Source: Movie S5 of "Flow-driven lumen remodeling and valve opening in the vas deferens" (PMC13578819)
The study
The authors image the vas deferens, the duct that carries sperm, in living, isoflurane-anaesthetised adult male mice and in isolated tissue. They apply phenylephrine, a drug used to trigger contraction of the duct, and study how the duct wall and its luminal contents behave, using fluorescent reporters, kinase biosensors and inhibitors.

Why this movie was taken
It is the baseline recording, made before any phenylephrine (label "Before"), for comparison with movies taken after the drug. It shows the proximal vas deferens of a Pax2-LynVenus mouse by intravital two-photon microscopy. The reporter labels the plasma membrane of sperm and of epithelial cells (greyscale, brighter means more signal). Orange arrows are velocity vectors computed by optical flow between consecutive frames; they are an overlay, drawn across the whole image, and not part of the tissue. Single panel; 88 frames, with a printed clock running from 0 to 50 s (roughly 0.6 s per frame if evenly spaced). Scale bar 50 µm.

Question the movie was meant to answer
What, if any, motion do the luminal sperm show before stimulation, and how is it organised in direction and over time?

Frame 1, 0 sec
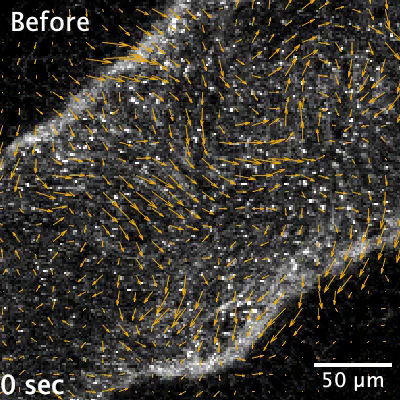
The vas deferens stores sperm between ejaculations and carries them onward when its wall contracts. Here two oblique bands of epithelium, labelled at their membranes by LynVenus, enclose a lumen roughly 190 µm wide, filled with a dense speckle that is probably mostly sperm membrane; single cells and flagella are not resolved. The thick smooth muscle coat should lie in the dark area outside the epithelium, unlabelled. In ejaculation, sympathetic nerves release noradrenaline and ATP onto that muscle; phenylephrine mimics the noradrenaline arm through α1-adrenoceptors. This recording asks what the contents do without that drive.

The duct is open and packed, with no obvious sign of a constriction squeezing it. The first velocity field divides the luminal contents into patches tens of micrometres across: neighbouring vectors agree within a patch but turn between patches, curving in places like an eddy, with no single direction along the duct. That would fit local stirring better than bulk transport. However, vectors of similar length also lie over the epithelium and just outside it, so wall movement, breathing or noise in the flow estimate could contribute. Stored sperm are generally held nearly quiescent, so whether these move by flagellar beating or are carried passively is open. One interval cannot show whether the pattern persists.

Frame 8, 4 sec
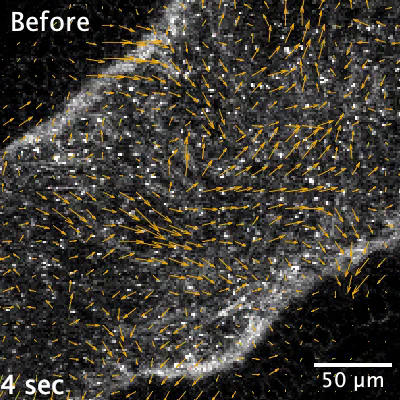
The luminal contents creep along a curved path while the duct stays relaxed. Over 4 s, faint strands in mid-lumen, perhaps aligned flagella, advance about 4 to 5 µm, a little over 1 µm/s. Their path crosses the duct toward the opposite epithelium and then bends along it toward its upper-right end, so the differently directed patches at 0 s look like parts of one bend. Contents beside the upper-left epithelium hardly advance.

Mid-lumen vectors follow the same path, but they swing in strength: coherent around 2 s, scattered within a frame or so, strong again by 4 s. The strands do not stop and start so sharply, so small tissue shifts or estimation noise probably ride on a steadier stream.

In vitro work found that sperm are stored quietly in the cauda epididymis (PMC11278975), so fluid carrying inactive sperm is a real alternative to weak collective beating. At about 0.6 s per frame, individual flagellar beats would be missed. Each epithelial band moves outward by about 1 µm at most, so no contraction is squeezing the contents.

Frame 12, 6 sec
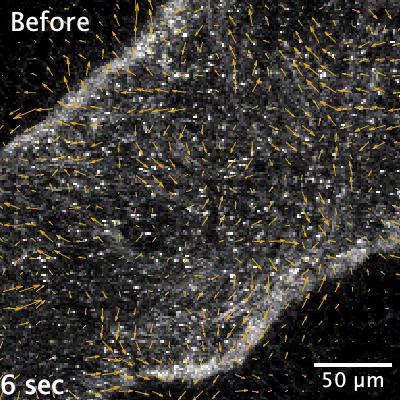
The slow stream continues through mid-lumen, somewhat weaker, while the contents beside the upper-left epithelium slip backward. The mid-lumen texture still advances across the duct and toward its upper-right end at roughly 1 µm/s. A faint curved strand beside a dark patch in the lower-left lumen, possibly a bundle of flagella, is carried about 1.5 µm with it. Frame by frame the vectors look more abrupt: faint by about 5 s, strong in the next frame, scattered again by 6 s.

Over the same interval, vectors at the upper-left epithelium reverse from inward to outward and that wall moves out by about 1 µm. The contents lying against it drift toward the duct's lower-left end at about 0.5 µm/s, opposite to the stream. The wall therefore probably drags the layer beside it, while the central contents slide past. A uniform shift of the whole tissue could not give both directions at once, though breathing could deform the duct unevenly.

The lumen is slightly wider than at the start, so there is no squeeze. Whether sperm beat or are carried remains open.

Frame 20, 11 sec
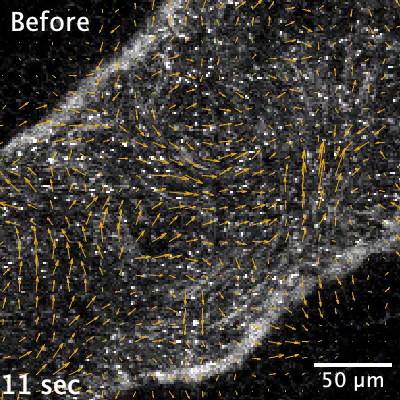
The luminal stream slows, then recovers into its longest coherent stretch so far. Between about 6 and 8 s the central texture advances at only about 0.7 µm/s; by 9 to 10 s it is back near 1.4 µm/s. The vectors agree: they turn in an arc around 6 s, fade and scatter around 8 s, then hold their order from 9 to 11 s. The path is the same throughout, across the duct and then toward its upper-right end.

At 11 s the stream runs along a faint curved strand in mid-lumen, probably aligned flagella, while contents to its left head up toward the upper-left epithelium. The stream is therefore a bend fed from the left, not a straight drift. The mid-lumen strand advances about 4 µm over this interval, and the one beside the dark patch about 6 µm. The contents really are being displaced, slowly.

Locally aligned, weakly beating sperm could produce this, as could viscous fluid creeping past a packed mass. Vectors over the epithelium flip from frame to frame, but both walls have moved slightly outward since the start. The lumen is about 4 µm wider, so nothing is squeezing it.

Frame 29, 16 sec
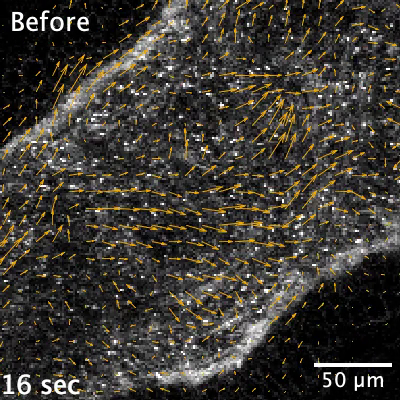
The luminal contents and the upper-left wall jolt together on top of the slow stream, so part of each surge is shared tissue movement. Late in second 11, vectors over that epithelium point inward and continue across the upper lumen toward the opposite wall. By 12 s they point outward and the central vectors nearly vanish. A breath or pulse could push the duct and let it recoil, and sampling about every 0.6 s could alias such a rhythm.

The stream itself slows at that moment, to about 0.7 µm/s, but does not reverse. From 13 to 15 s single-frame vectors scatter, yet the texture beneath them keeps advancing at 1.0 to 1.3 µm/s. By 16 s a broad stream again crosses mid-lumen and bends toward the duct's upper-right end.

The mid-lumen strand and the strand beside the dark patch are carried about 3 and 4 µm over these 5 s. Jolts that average out cannot do that, so a persistent drive is needed: weak collective beating, or fluid creeping under a small pressure difference. The lumen does not narrow, so an obvious contraction is not supplying it.

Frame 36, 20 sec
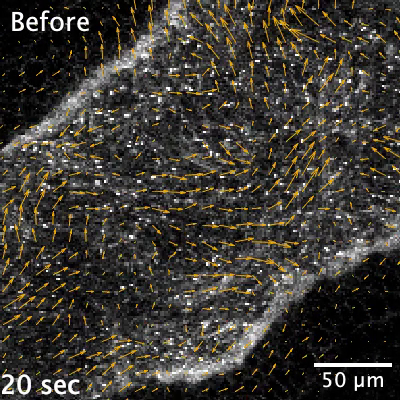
The luminal stream strengthens and moves partly independently of the wall. Late in second 16 the vectors weaken while the upper lumen and the upper-left epithelium shift outward together. By 18 s a strong arc again crosses the duct and bends toward its upper-right end, with little coordinated motion of that wall. A broader surge at 19 s includes some inward wall motion. At 20 s the wall and upper lumen swing outward, yet the mid-lumen arc persists. Shared tissue movement therefore cannot explain all of it.

The central texture advances at 1.3 to 1.7 µm/s throughout, faster than before, and keeps turning the same way without a return stroke. Simple passive rocking would give no such net advance. The fine curved strands, probably aligned flagella, travel about 5 to 6 µm in 4 s. The texture leaving mid-lumen toward the upper-right end goes farther, about 7 µm.

Fluid carrying the sperm, or many weakly beating sperm moving together, would both displace strands in this way. The lumen does not narrow, so no squeeze accompanies the faster flow.

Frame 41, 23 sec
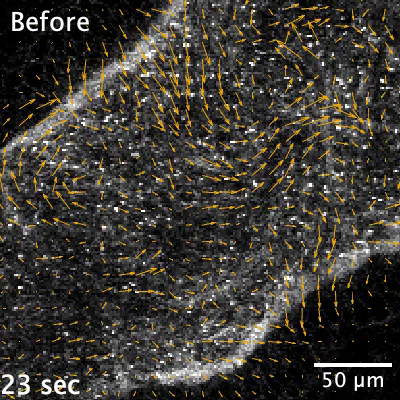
The luminal stream now runs almost evenly, at about 1.4 µm/s, although its vectors still look stop-start. They scatter late in second 20, re-form by 21 s and persist in changing form through 22 s. At 23 s they again cross from the upper-left side and bend toward the duct's upper-right end, while contents farther left turn up toward the upper-left epithelium. One meandering stream describes this well: up the left side, across mid-lumen, then along the duct, with slower eddy-like turning on the inside of its last bend.

At 23 s parts of the upper-left wall move inward while part of the opposite wall moves outward, roughly the same way. That suggests a small shift of the duct, perhaps from breathing or a pulse, rather than a squeeze, and it probably boosts this latest surge. The 21 to 22 s stream had no such consistent wall motion.

The mid-lumen strands are carried about 3 µm in these 3 s, and texture in the leg bound for the upper-right end nearly 5 µm. The contents are therefore being moved, whether by weakly beating, aligned flagella or by the fluid around quiet sperm.

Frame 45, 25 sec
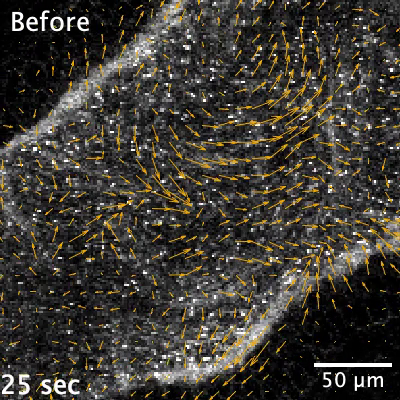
The luminal stream holds its pace while the upper-left wall moves in and out, so that wall is not its main driver. Late in second 23 a broad stream crosses the lumen, then steepens toward the duct's upper-right end by 24 s, while much of that wall moves outward rather than inward. The vectors nearly die for one frame, just as parts of the wall turn inward, and by 25 s a strong curved stream is back with the wall no longer pushing inward.

The one-frame lapse is not a return stroke. Over windows of about 2 s the central texture keeps advancing at roughly 1.5 µm/s. Mid-lumen strands move about 1 to 3 µm in this interval, and texture farther along the stream about 4 µm. A brief shift of the tissue, or a failed match in the flow estimate, could hide the motion for a single frame.

Steady displacement through opposite wall movements fits a drive within the contents, or a pressure difference along the duct. Weakly beating, aligned flagella and slow fluid flow remain the main candidates. At 25 s the opposite wall moves inward in one stretch and slides along itself in another, but the lumen does not narrow, so this is not a visible contraction.

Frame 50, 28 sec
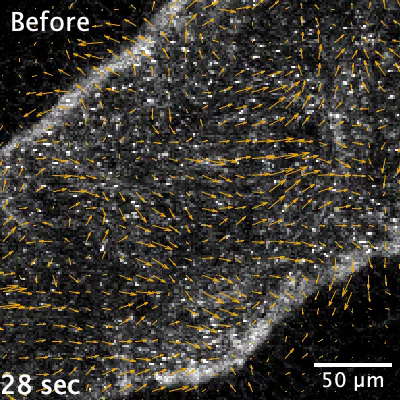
The luminal stream speeds up after another one-frame lapse and briefly splits. Its vectors weaken and steepen at 26 s, partly recover, then collapse at 27 s, when some in the upper mid-lumen point back across the lumen or toward its lower-left end. Within one frame a wide stream crosses the duct, one branch bending toward the upper-right end and the other toward the opposite epithelium. By 28 s it is flatter, and the lower-left lumen flows the same way.

The backward vectors do not carry the contents back. Mid-lumen strands advance 3 to 4 µm over these 3 s, and the central texture accelerates from about 1.4 to 2 µm/s. The local reversal was therefore probably a jolt or an estimation error rather than a return flow.

Both walls have crept outward since the recording began, and the lumen is now about 7 µm, or 4%, wider, although a small focus change across a curved duct could contribute. That is the opposite of a squeeze. The faster flow could come from groups of weakly beating sperm aligning, or from fluid drawn along the duct; the movie does not separate them.

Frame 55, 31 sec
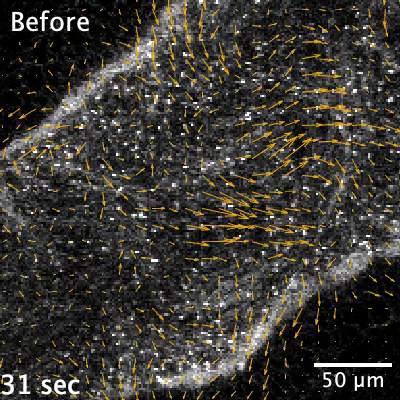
The luminal stream reaches its fastest sustained pace so far, with no lapse for about 3 s. Much of the mid-lumen nearer the opposite epithelium keeps streaming across the duct or toward its upper-right end, while the pattern around it reorganises. The stream steepens late in second 28, then swells at 29 s into a broad surge from the upper-left side. By 30 s it curls around the upper mid-lumen as part of an eddy, then weakens. At 31 s it splits, one branch bending toward the upper-right end and the other crossing toward the opposite epithelium.

The central texture moves at about 1.6 to 2 µm/s. It carries the mid-lumen strands 3 to 4 µm, and the texture bound for the upper-right end about 6 µm, so this is real displacement and not only a bias in the vectors.

From 29 s parts of the upper-left wall move inward while the opposite wall moves outward, each by a micrometre or so. A small shared shift of the duct probably adds to the surge, but it is too small to account for the distance travelled. The lumen does not narrow, so weak collective beating or slow fluid flow remains the likelier drive.

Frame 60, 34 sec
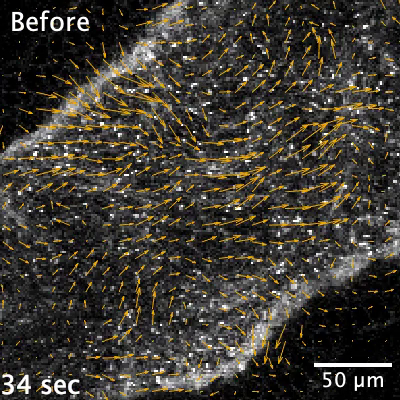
The luminal stream slows sharply, then surges as the upper-left wall swings inward. Late in second 31 it still sweeps from the upper-left side toward the duct's upper-right end, but by 32 s its vectors collapse, and the central texture drops to about 0.9 µm/s. At 33 s the upper-left half of the lumen and parts of that wall move outward, while contents nearer the opposite side keep a weak upper-right heading. Vectors then swing toward the opposite wall and the lower-left end. By 34 s nearly the whole lumen streams across the duct at about 2 µm/s.

The upper-left wall moves out by about 1 µm and then in by about 2.5 µm across this swing, with little change in the opposite wall. A brief deformation of the duct, perhaps from breathing, therefore probably shapes both the reversal and the surge.

The reversal does not undo the transport. Mid-lumen strands still end about 3 µm farther along, and the texture in the upper-right leg about 5 µm, while only contents close to the upper-left wall slip back. The lumen returns to within a few micrometres of its earlier width, so this does not look like a sustained contraction.

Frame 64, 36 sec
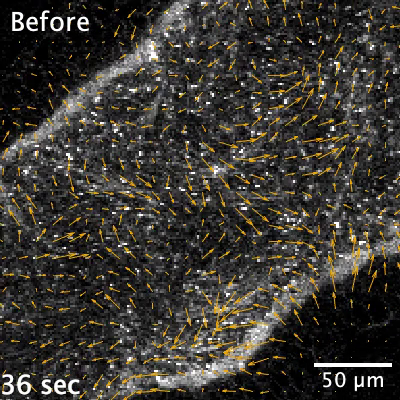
The luminal contents keep streaming while the duct wall recoils, the clearest separation of the two so far. Late in second 34 the surge peaks, with even the lower-left lumen and parts of both walls heading along or across the duct toward its upper-right end, so some shared tissue shift is likely. By 35 s the left half falls quiet, yet the lumen nearer the opposite wall still streams toward the upper-right end.

At 36 s the opposite wall springs back toward the upper left by about 1 to 2 µm over two frames and parts of the upper-left wall head the same way, while mid-lumen contents fan the other way. Contents beside the opposite wall run toward the lower-left end. Shift and recoil explain only part of this.

A bright mid-lumen spot advances about 2 µm in these 2 s, and texture in the leg bound for the upper-right end about 5 µm, against the recoil. Something other than the wall's momentary movement must therefore carry the contents. Weak, locally aligned beating could do so, as could fluid already flowing along the duct. The lumen loses only about 2 µm of width, so there is no marked constriction.

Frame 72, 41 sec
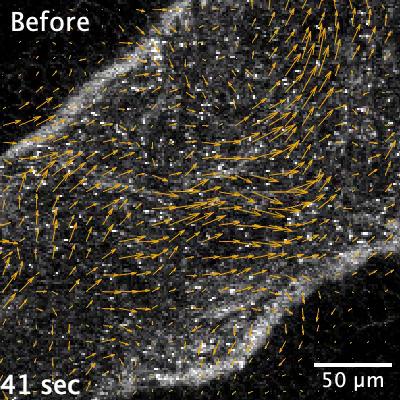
The luminal stream keeps its course while the walls change direction, and ends in a surge nearly as broad as the one at 34 s. At 37 s it crosses mid-lumen and bends toward the duct's upper-right end. At 38 s part of the upper-left wall pushes inward, yet within a frame that push is gone and the stream only fans out. The central texture runs at about 1.2 to 1.8 µm/s through all this, and the leg bound for the upper-right end is faster and straighter than early in the recording. By 40 s mid-lumen vectors lose their order, though contents farther toward that end hold their heading.

At 41 s the stream spans most of the lumen. The upper-left wall moves mostly along itself, toward the upper-right end, while the opposite wall shows only weak, mixed motion. A rigid shift of the duct therefore fits this surge less well than the one at 34 s.

The bright mid-lumen spot now looks like an oblique strand, perhaps flagella bending or tilting into focus. It has been carried about 3 µm in 5 s, slower than the stream beyond it, so the contents shear past one another. Weak collective beating or slow fluid flow could drive this. The lumen shows no constriction.

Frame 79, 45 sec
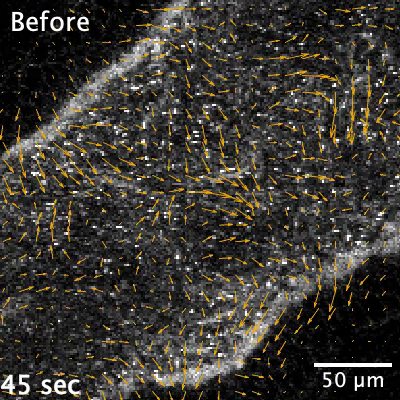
The luminal stream drops to its slowest pace so far, then recovers. The 41 s surge collapses within a frame, although part of the upper-left wall is then moving inward. At 42 s that wall moves outward, some contents beside it run back toward it, and the central texture slows to about 0.6 µm/s without reversing. By 43 s the usual bend toward the duct's upper-right end has rebuilt, and by 44 s the texture is advancing at about 1.3 µm/s again.

At 45 s the vectors flip for a single frame: contents near the upper-right end cross the duct and turn sharply toward the opposite epithelium. The upper-left wall moves inward and the opposite wall outward or along itself in that frame, so a small duct shift, perhaps from breathing, probably produces the flip. The texture beneath keeps its forward course, so I read it as a jolt and not a change of flow direction.

The mid-lumen strand advances about 3 µm over these 4 s, less than in faster stretches but still forward. The slowing while the wall moves outward suggests that wall movement modulates a stream it does not create. The lumen keeps nearly the same width, so no contraction is visible.

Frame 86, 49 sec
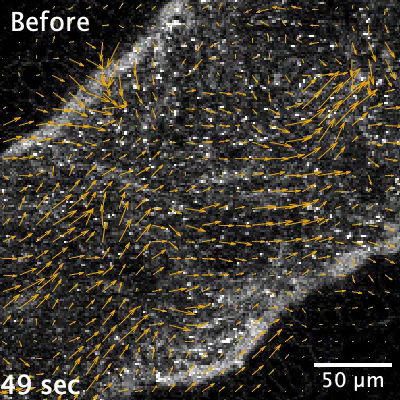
The luminal stream continues toward the duct's upper-right end and spreads into the left of the lumen. The usual bend is back in the frame after the 45 s flip. By 46 s the mid-lumen vectors quieten while contents farther toward the upper-right end keep streaming and the upper-left wall moves outward. A partial stream at 47 s scatters by 48 s, and at 49 s a surge spans much of the lumen, including contents at the lower left that were often left out. The texture there now moves as fast as that in mid-lumen, about 1.1 to 1.5 µm/s, after being about half as fast early on.

At 49 s the upper-left wall pushes inward and the opposite wall slides along itself toward the same end, so tissue movement probably boosts the surge. It cannot easily explain 46 s, when wall and stream diverge. Weak beating or slow fluid flow could.

The mid-lumen strand is carried about 3 µm more in these 4 s, and the lumen keeps its width to within a micrometre. Before phenylephrine, the contents therefore creep at around 1 µm/s along a curved path, without a visible contraction.

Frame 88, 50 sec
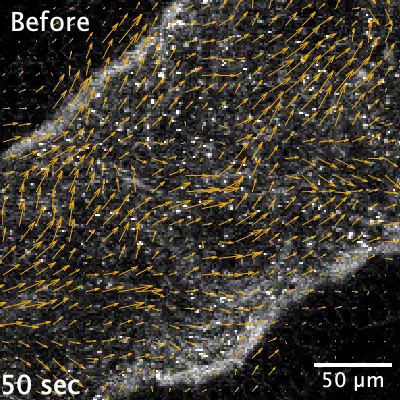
The luminal sperm mass ends the recording in a sustained surge that turns from crossing the duct to running largely along it. The stream holds without a lapse from 49 s. It first steepens toward the duct's upper-right end, and by 50 s most of the lumen shares that heading, though a branch still bends toward the opposite epithelium. The texture advances at about 2 µm/s, among the fastest seen, and the left of the lumen moves as fast as the centre.

Over the same second, the upper-left wall switches from pushing inward to moving along itself, while the opposite wall moves only weakly. Contents lying against the upper-left wall, usually almost still, now slide the same way. Axial sliding of the duct probably adds to this final form, but a wall push does not account for the whole surge. Weak collective beating or fluid flow along the duct could supply the rest.

The mid-lumen strand is faint by now but still creeps forward, by about a micrometre. The undrugged duct therefore ends as it began: slowly stirred along a curved path, with fluctuating speed and no visible contraction.

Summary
The vas deferens stores densely packed sperm and moves them when sympathetic signals contract its smooth muscle; phenylephrine would imitate the α1-adrenergic part. In this undrugged duct, LynVenus outlines two epithelial bands around an open lumen about 185 µm wide. The contents creep slowly throughout the 50 s. They head up the left side, cross mid-lumen, then bend along the duct toward its upper-right end, with slower eddy-like turning beside the upper-left epithelium. The central stream averages about 1.4 µm/s and varies between 0.6 and 2.1 µm/s over windows of about 2 s. It is slow near 7, 12, 32 and 42 s, fast near 28, 34 and 50 s, and never reverses over such a window. Traceable mid-lumen strands travel about 30 µm in 35 to 40 s. Single-frame vectors swing far more, and about half of their variation along the duct is shared with the walls, probably through breathing or pulsation. Apparent reversals at 33, 42 and 45 s do not carry the central contents back. The walls shift by only a few micrometres, and the lumen widens by up to 4% around 28 s, so no squeeze is visible.

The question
Largely answered. Before stimulation, the luminal contents show slow, curved, locally varied motion: coherent over tens of micrometres, persistent in mid-lumen, weak or backward beside the upper-left wall. Its speed fluctuates without a clear regular period, and the stream becomes straighter and faster in the second half. In the same study's recording two minutes after phenylephrine, most of the visible lumen streams along the duct at about 14 to 16 µm/s, roughly ten times faster and far more uniform. The movie cannot show whether sperm beat or are carried: single sperm are unresolved and frames are about 0.6 s apart. One optical section also cannot show whether fluid returns at another depth, so net delivery along the duct remains unproven.

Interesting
1. The resting stream, around 1 µm/s, is of the same order as the 53 µm/min estimated for average sperm transport through the mouse epididymis (PMC11278975). It could be continued slow inflow from the epididymis, a small pressure difference or weak collective beating. In vitro, sperm are stored quietly in the cauda (PMC11278975), whereas active dense sperm can swirl (PMC5908526). Confidence: high for slow displacement in this plane, low for cause. Test: immotile-sperm mutants, tracer beads and faster imaging.

2. The curved path persists while the walls jolt in different directions. A bend in the duct, flow above or below this plane, or shared sperm alignment could shape it; stereocilia are immotile in the epididymis (PMC11278975) and probably here, so ciliary drive is unlikely. Confidence: high for the path, low for its origin. Test: repeated z-stacks, identification of the urethral end, and recorded breathing and pulse.

3. Bright streaked texture beside the lower-right epithelium (16, 50 s) drifts toward that epithelium and the duct's lower-left end at about 0.6 µm/s, partly against the main stream. Such movement fits luminal sperm turning out of the plane better than a fixed epithelial fold. Confidence: low to moderate. Test: z-stacks with separate sperm and epithelial labels.

